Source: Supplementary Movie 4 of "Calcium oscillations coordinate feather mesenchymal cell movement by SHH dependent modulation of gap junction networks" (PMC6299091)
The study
The authors culture embryonic chicken dorsal skin and use calcium imaging, channel blockers and cell tracking to study ion channels, gap junctions and cell movement during feather bud elongation.

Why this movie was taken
It is one of a series in which buds of different stages and skin preparations are given high-KCl solution (100 mM), which depolarizes membranes, to test for voltage-gated calcium channels. Here: a stage H&H 34 bud in a whole skin explant, infected with a virus expressing GCaMP6s (green, brighter when calcium rises) and mCherry (red, reference for uneven viral expression). Left panel: green and red merged. Right panel: GCaMP6s/mCherry ratio in pseudocolor; no color scale is printed. The bud contains epithelium and mesenchyme, but the boundary is not marked. Solution exchange in the bath is slow (up to about 2 min); when KCl is applied is not stated or labelled. Clock 00:00 to 08:57, apparently min:s. Scale bar 50 µm.

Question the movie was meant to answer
Does calcium in the bud's cells change when KCl is applied, and if so when and where?

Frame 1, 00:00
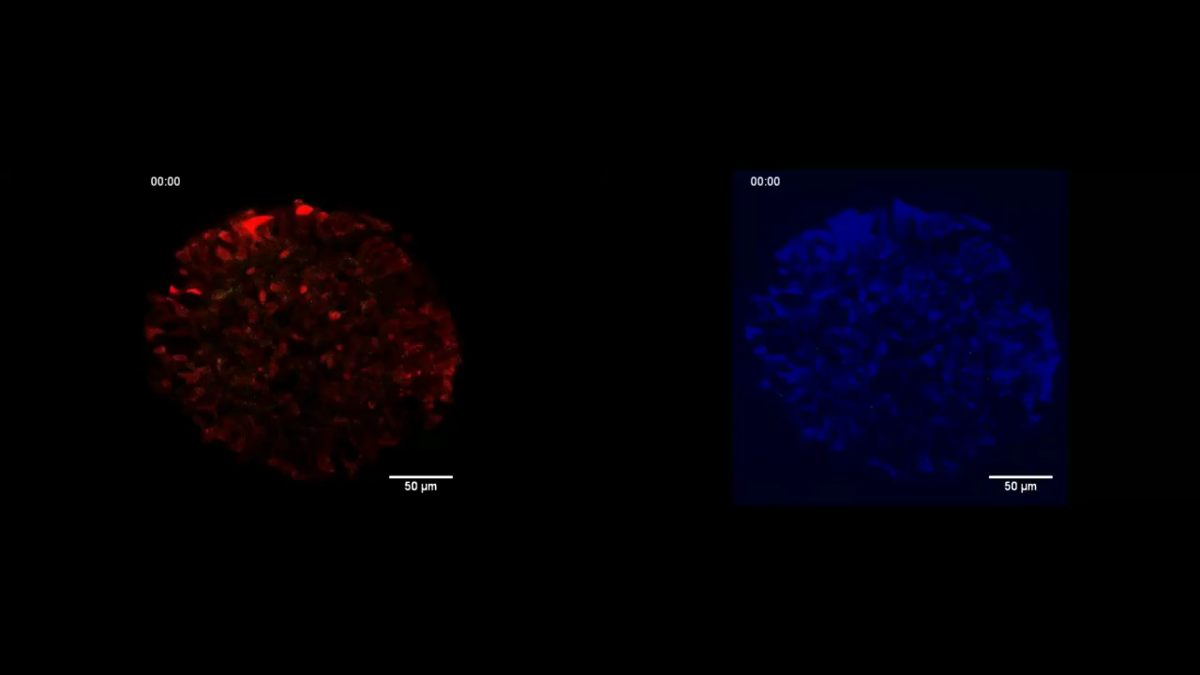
This is a chicken feather bud, a mound of skin in which an epithelial sheet covers a core of dermal mesenchyme. The two layers signal to each other as the bud elongates, and mesenchymal cells can share ions and small messengers where gap junctions couple them. Resting cells generally keep cytosolic calcium near 100 nM, about ten-thousandfold below the fluid outside, by pumping it out or into the ER, so even brief channel opening can raise it sharply. High KCl shifts the potassium equilibrium potential toward zero and depolarizes the cells. Any cell with functional voltage-gated calcium channels should then admit calcium, and GCaMP6s should brighten relative to mCherry.

At the start the bud's cells appear to be at rest. Many cells across the bud carry mCherry, strongly in a few near one edge and weakly elsewhere, as expected of patchy viral infection, while GCaMP6s is barely detectable and the ratio is uniformly low. The faint cell-to-cell differences in the ratio panel follow mCherry brightness, so they probably reflect expression rather than calcium. No cell or region stands out as active, although one frame cannot exclude occasional spontaneous transients, and without a scale "low" is only relative. The unmarked tissue boundary leaves epithelial and mesenchymal cells unassigned.

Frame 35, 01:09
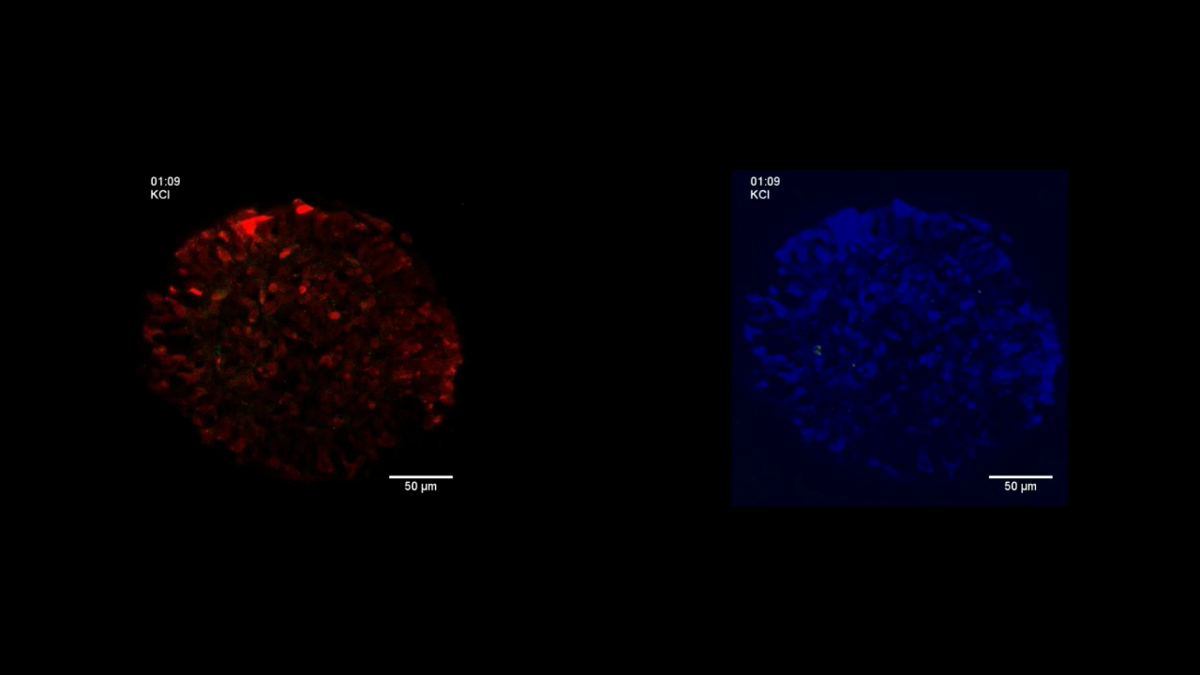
Before KCl can have acted, a few isolated cells inside the bud are already raising and clearing calcium on their own. One interior cell or small cluster shows a high GCaMP6s/mCherry ratio from 00:18 to 00:34; a second site nearer the strongly mCherry-positive edge joins it at 00:31, and both are back to baseline by 00:44. A very small spot is then active from 00:44 to about 01:06, and a different site is lit at 01:09. GCaMP6s brightens at the main sites in the merged view too, so low mCherry alone does not explain these signals. The earlier picture of a resting bud thus holds for most cells, but not all.

Transients of roughly ten to twenty seconds suggest brief ER release or channel opening followed by pumping; this movie cannot separate them. No activity visibly spreads to neighbours, so any coupling here is not carrying a wave.

The KCl label comes on at 01:00. Nine seconds later the bud shows no collective rise, and the core's mean ratio is still at its starting level. Slow bath exchange means depolarization may still be pending, and the site active now resembles the earlier spontaneous ones.

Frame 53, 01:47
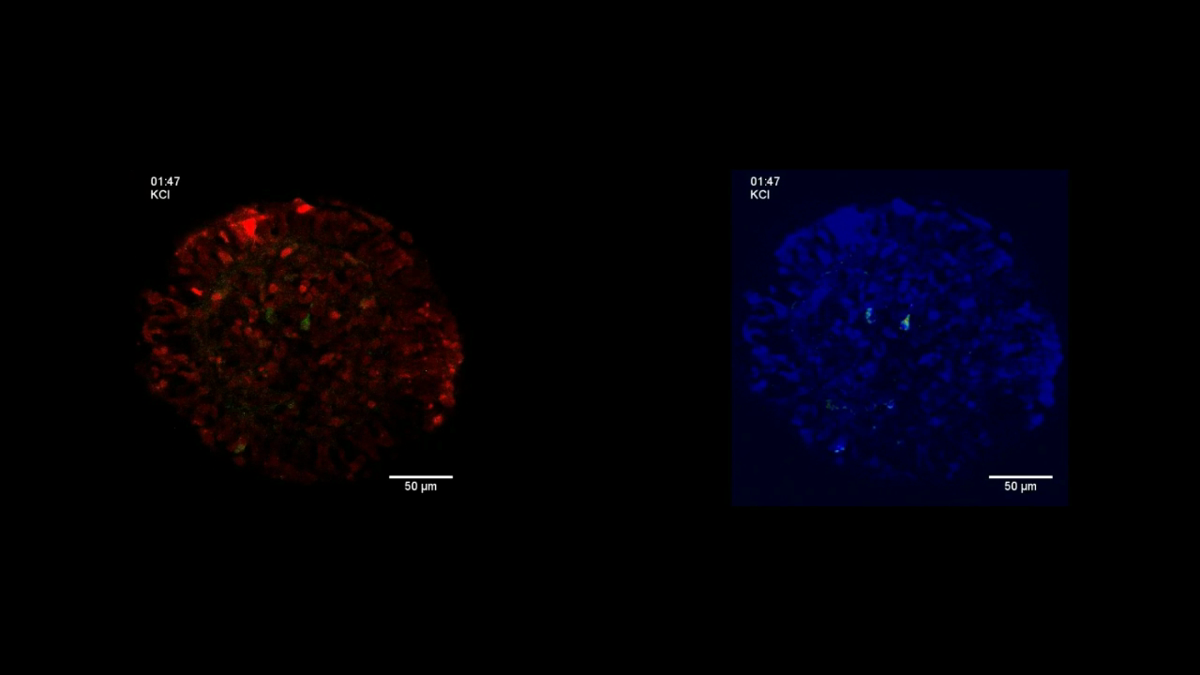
The core's calcium is beginning to rise as a population, beneath single cells that still fire on their own schedules. GCaMP6s brightens diffusely from about 01:35, and by 01:47 the mean GCaMP6s/mCherry ratio is about 15–30% above its start at every depth of the core, while the rim's is unchanged. The slight gain in mCherry is too small to account for it. A lag of some 35 seconds after the KCl label fits slow bath exchange, so this is probably the first KCl effect: depolarization opening calcium channels in many cells at once.

Individual cells stand out more strongly. The site active at 01:09 fades by 01:28. Two others switch on at 01:12 and a neighbour of one by 01:22. The strongest of these nearly clears by 01:41, then brightens again by 01:47, suggesting that one cell or small cluster can fire repeatedly. A teardrop-shaped cell with a thin process rises abruptly at 01:37 to the highest ratio of this interval, and several sites in the opposite half of the bud are active by 01:47. These may be cells brought to threshold early, or the earlier spontaneous firing continuing.

At 01:47 one mCherry-positive cell in the rim also flashes, so its GCaMP6s works. The scattered onsets show no travelling wave.

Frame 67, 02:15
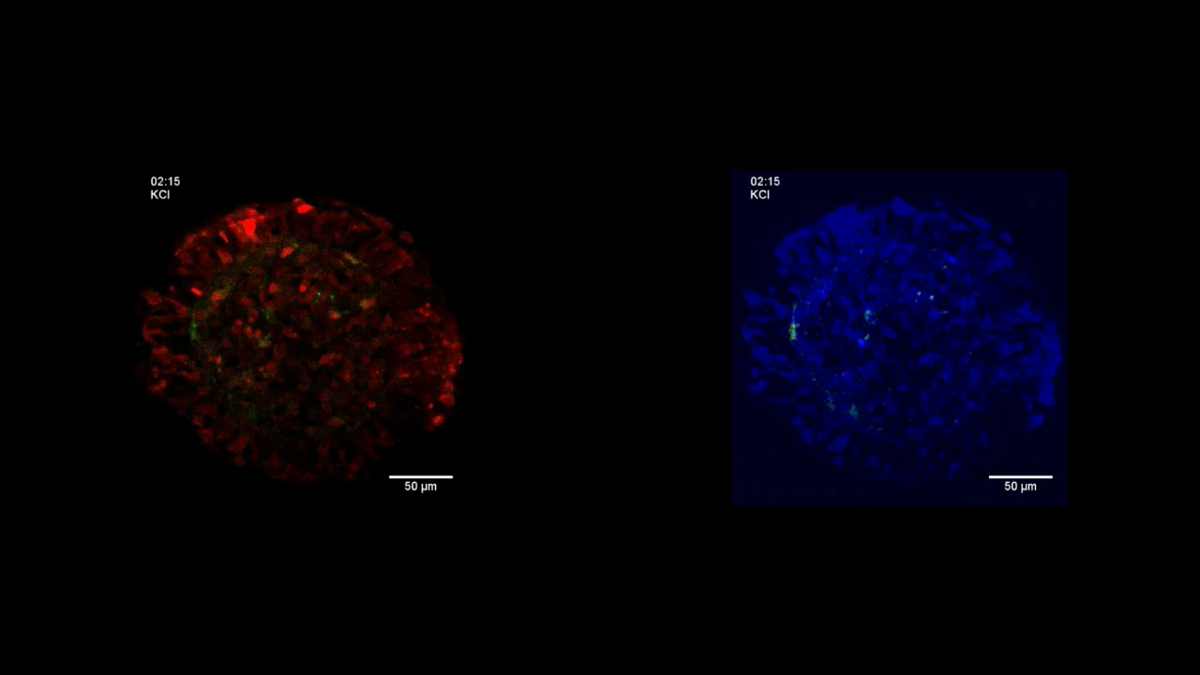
The collective rise is now clear across the core: by 02:15 the mean GCaMP6s/mCherry ratio is about 1.5 times its start in the deep core and 1.8 times at the border, and roughly two thirds of the core has gained at least 30%. The rim's typical ratio has not moved. Calcium entering many cells together, a little more than a minute after the KCl label, fits depolarization arriving through slow exchange and opening voltage-gated channels, though no blocker tests that here.

The rise is uneven. From 02:06 to 02:15 speckled activity builds in a patch and along an arc just inside the rim on one side of the bud, where one site rises sharply within seconds. Earlier responders follow separate courses: the strongest cell at 01:47 clears by about 02:03, while its neighbour stays elevated through 02:15, often as a ring, probably cytoplasm around a nucleus with little sensor.

The radially elongated rim cells, probably epithelium, mostly stay low, so the main responders are probably mesenchymal. The rim cell that flashed at 01:47 is quiet again by 02:00, when a second, distant rim cell flashes briefly. Rim cells can therefore raise calcium singly without joining the shared rise. No wave is visible.

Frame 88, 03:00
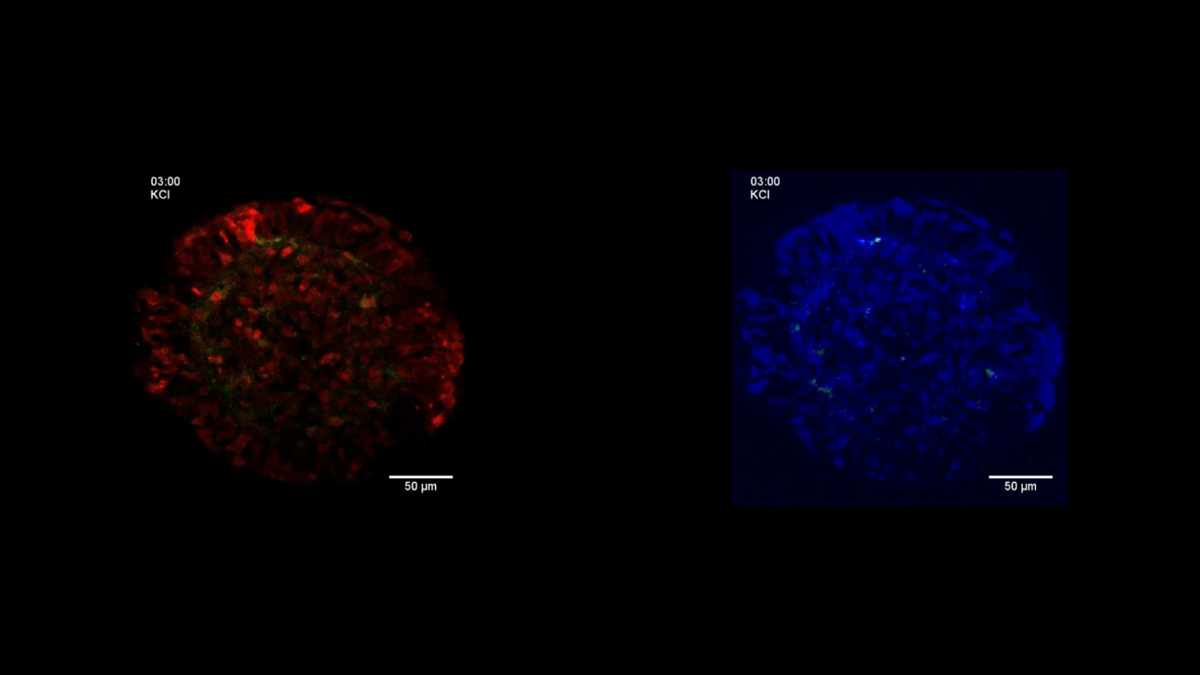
The core's shared calcium rise has reached a shelf, with single-cell events running on top of it. Between 02:15 and 03:00 the mean GCaMP6s/mCherry ratio holds near 1.4–1.5 times its start in the deep and middle core and creeps up to about twice its start along the border; the rim does not rise. Calcium entry is now roughly balanced by pumping in the interior and still slightly ahead of it near the border. The pseudocolor ratio shows most of this shared gain only as low values, so the quiet-looking cells are not at rest.

Two well-separated cells rise by 02:22. One is spindle-shaped and lies just inside the rim; the other has a cell body with a thin process, a shape that fits mesenchyme. Both decline through 02:38, and their ratio is nearly at baseline by 02:53, a fast rise and slower fall consistent with brief entry or release followed by pumping. The long-active central cell also fades, and the strong site on the arc shrinks.

By 02:44 another site appears at the inner edge of the rim, with matching GCaMP6s, and remains active at 03:00. One on the opposite side strengthens by 02:53.

Two minutes after the KCl label came on, the response is broad but modest. That fits voltage-gated entry that is weak or only partly recruited, with a responsive minority firing strongly.

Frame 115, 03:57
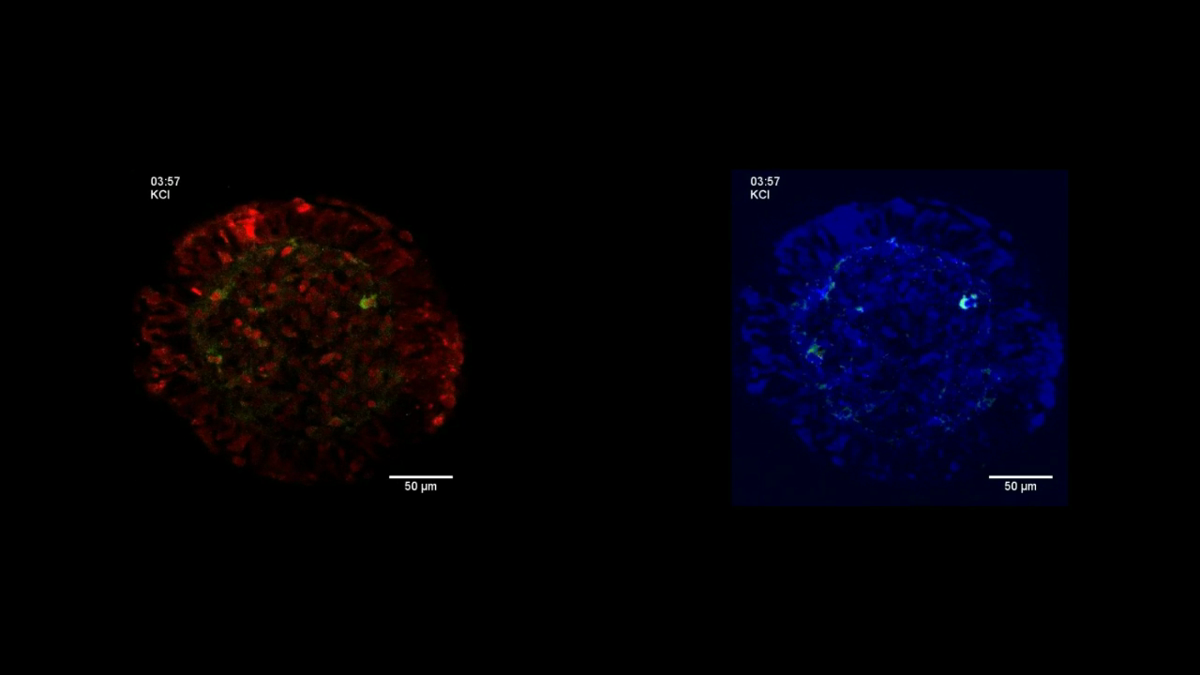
A second, steeper climb of calcium is under way in the core. From about 03:30 the mean GCaMP6s/mCherry ratio leaves its shelf at every depth, reaching about 1.8 times its start in the deep core and 2.3 times at the border by 03:57, by when about 90% of the core has gained at least 30%. Further depolarization as the bath finishes exchanging could cause this; entry from ER or store-operated channels added to the first response is another possibility.

Some cells hold calcium high. One cell or small cluster in the outer interior climbs from barely elevated at 03:00 to its brightest at 03:57, mostly around a dark centre that is probably the nucleus. Such a slow, sustained climb fits maintained depolarization, with entry outpacing pumping, better than a single brief release. Other cells still cycle. The teardrop-shaped cell that fired at 01:37 fires again from about 03:19, peaks near 03:28 and clears by 03:47, so one cell can produce repeated transients. A cell on the opposite side jumps by 03:25 and is declining at 03:57.

The outer rim, probably epithelium, stays low despite being nearer the bath. KCl access alone therefore cannot explain the pattern; differences in channels or sensor level could. No wavefront is visible.

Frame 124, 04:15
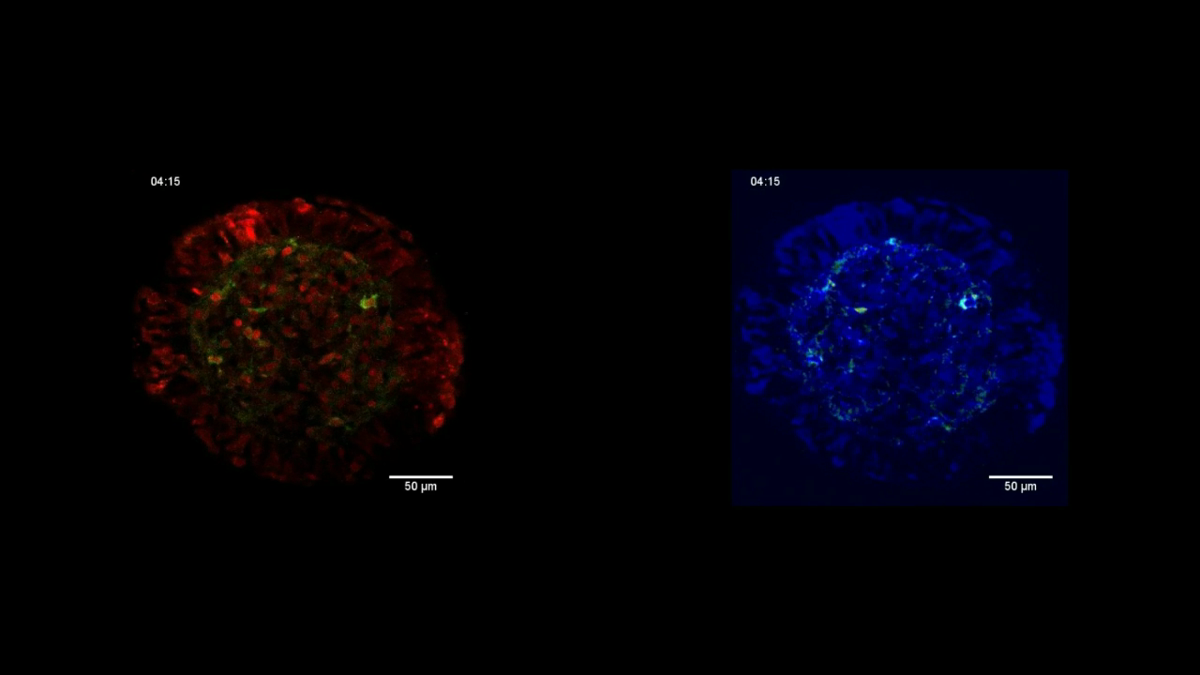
Calcium continues its second climb through the whole core. Between 03:57 and 04:15 the mean GCaMP6s/mCherry ratio rises from about 1.8 to 2.3 times its start in the deep core and from 2.3 to 2.8 times at the border, so depth changes the level more than the timing. The pseudocolor ratio picks out the higher border first, where weak activity thickens on opposite sides at about the same time. Near-parallel recruitment at all depths fits a shared stimulus such as depolarization better than a signal relayed from cell to cell, and no front is visible. The outer rim stays low.

Individual cells still differ. The perinuclear responder holds its high calcium, while a slender cell deeper in the core climbs from 03:57 to its brightest so far at 04:15, a shape consistent with mesenchyme. The declining cell on the opposite side dims further, then partly recovers by 04:15.

The KCl label, on for three minutes, is gone by 04:03, possibly marking the start of washout. The response began some 35 seconds after the label came on, so a similar delay should be expected before cells repolarize. Continued rise now therefore neither confirms nor excludes voltage-gated entry; a later fall would be more informative.

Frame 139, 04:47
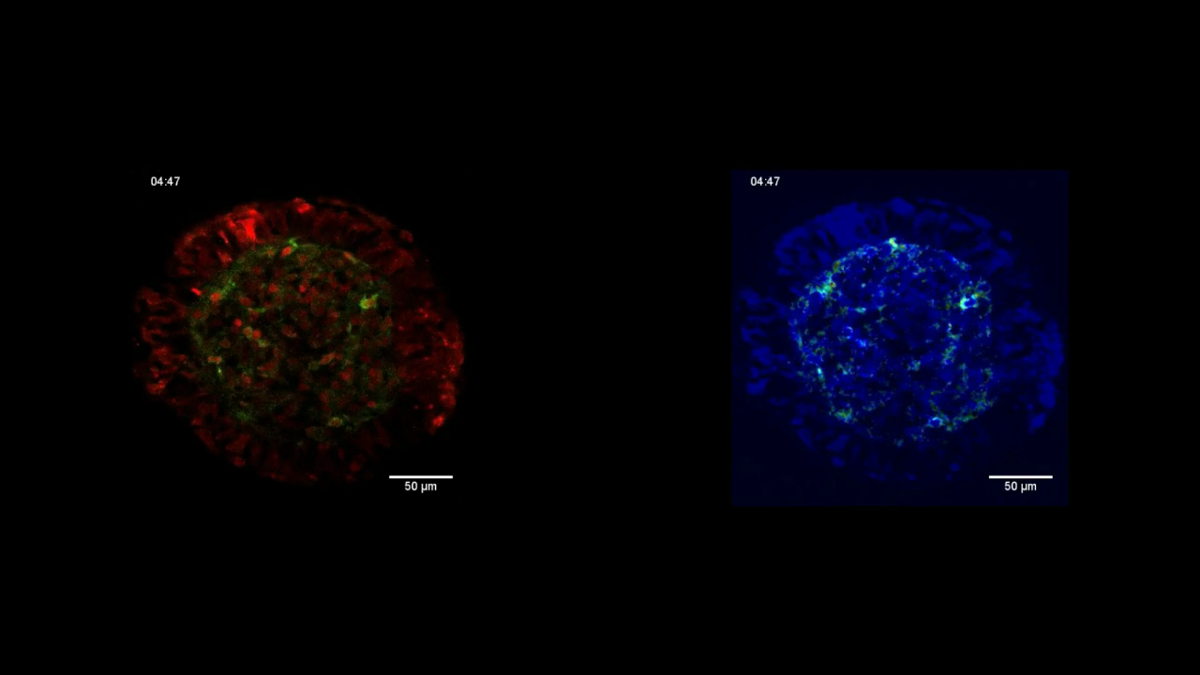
The core's shared calcium rise is approaching its height. Between 04:15 and 04:47 the mean GCaMP6s/mCherry ratio climbs to about three times its start in the deep and middle core and about 3.4 times at the border, and the climb is slowing. Nearly the whole core now takes part, seen as a mesh between mCherry-filled cell bodies, probably thin cytoplasm and processes around nuclei that contain little sensor. The core's low-ratio patches therefore need not be silent cells.

This fits lingering depolarization with calcium entry slightly outpacing pumping. All depths climb together, although the border stays highest, so the mesh appears to fill from the border inward mainly because border cells reach visible levels first. Slow KCl diffusion or gap-junction coupling could add to that difference, but no sharp front separates active from inactive cells.

Individual behaviour persists on top: the perinuclear responder stays high, a site on the border strengthens by 04:25 and remains active, and the slender deep cell fades slightly by 04:47. The outer rim, probably epithelium, still shows no collective rise. About 45 seconds after the label disappeared there is no collective recovery, a delay close to the one seen at onset.

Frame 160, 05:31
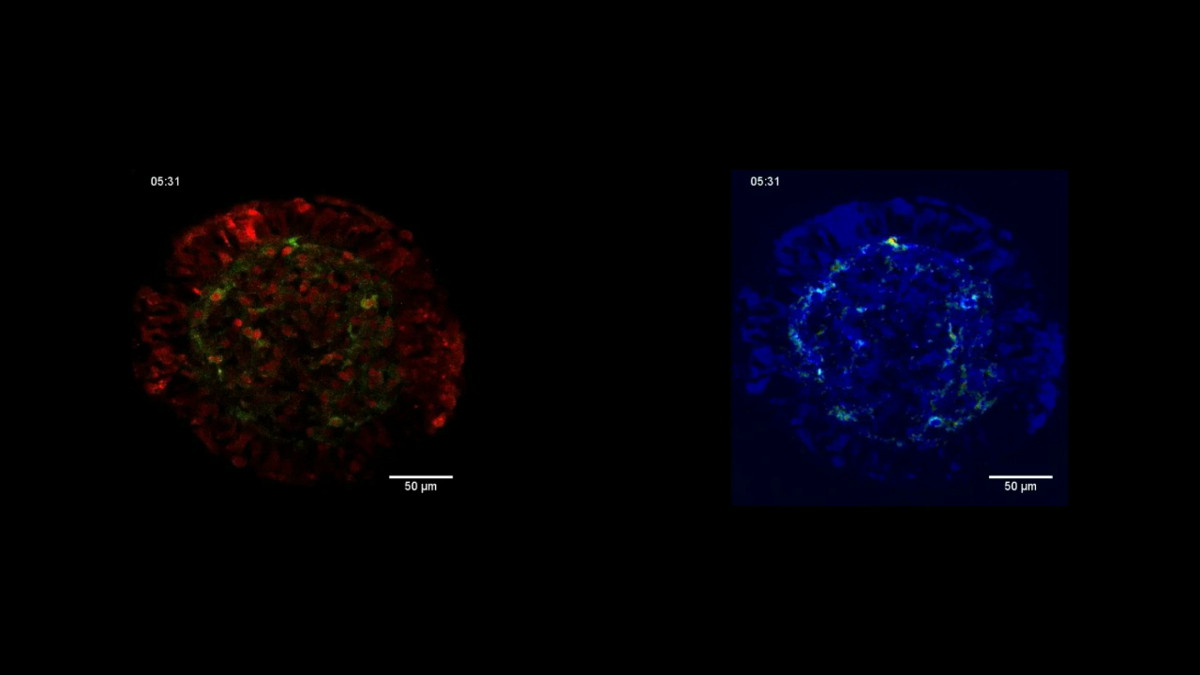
The core's collective calcium rise has peaked and begun to reverse. The mean GCaMP6s/mCherry ratio crests at about 3 to 3.5 times its start between 04:50 and 05:05, then turns down, and the mesh thins progressively. By 05:31 the deep core has lost nearly a third of its rise, whereas the border has lost only about a tenth, so a broken ring of active cells stands out there; the deep core looks quiet by comparison but is still well over twice its starting ratio. The turn comes roughly a minute after the KCl label disappeared, similar to the delay at onset, and fits washout letting cells repolarize while pumps clear calcium. Channel inactivation or store depletion could also contribute.

Deep cells recover before border cells, although KCl should leave the border first if it washes in and out from outside. Exchange alone is therefore a poor explanation; border cells probably admit more calcium or clear it more slowly.

The border site beside the rim climbs to its highest by about 05:05 and is still there at 05:31, while the long-active perinuclear responder weakens. One deep cell is active around its nucleus from about 04:50, then fades by 05:31. The outer rim remains low.

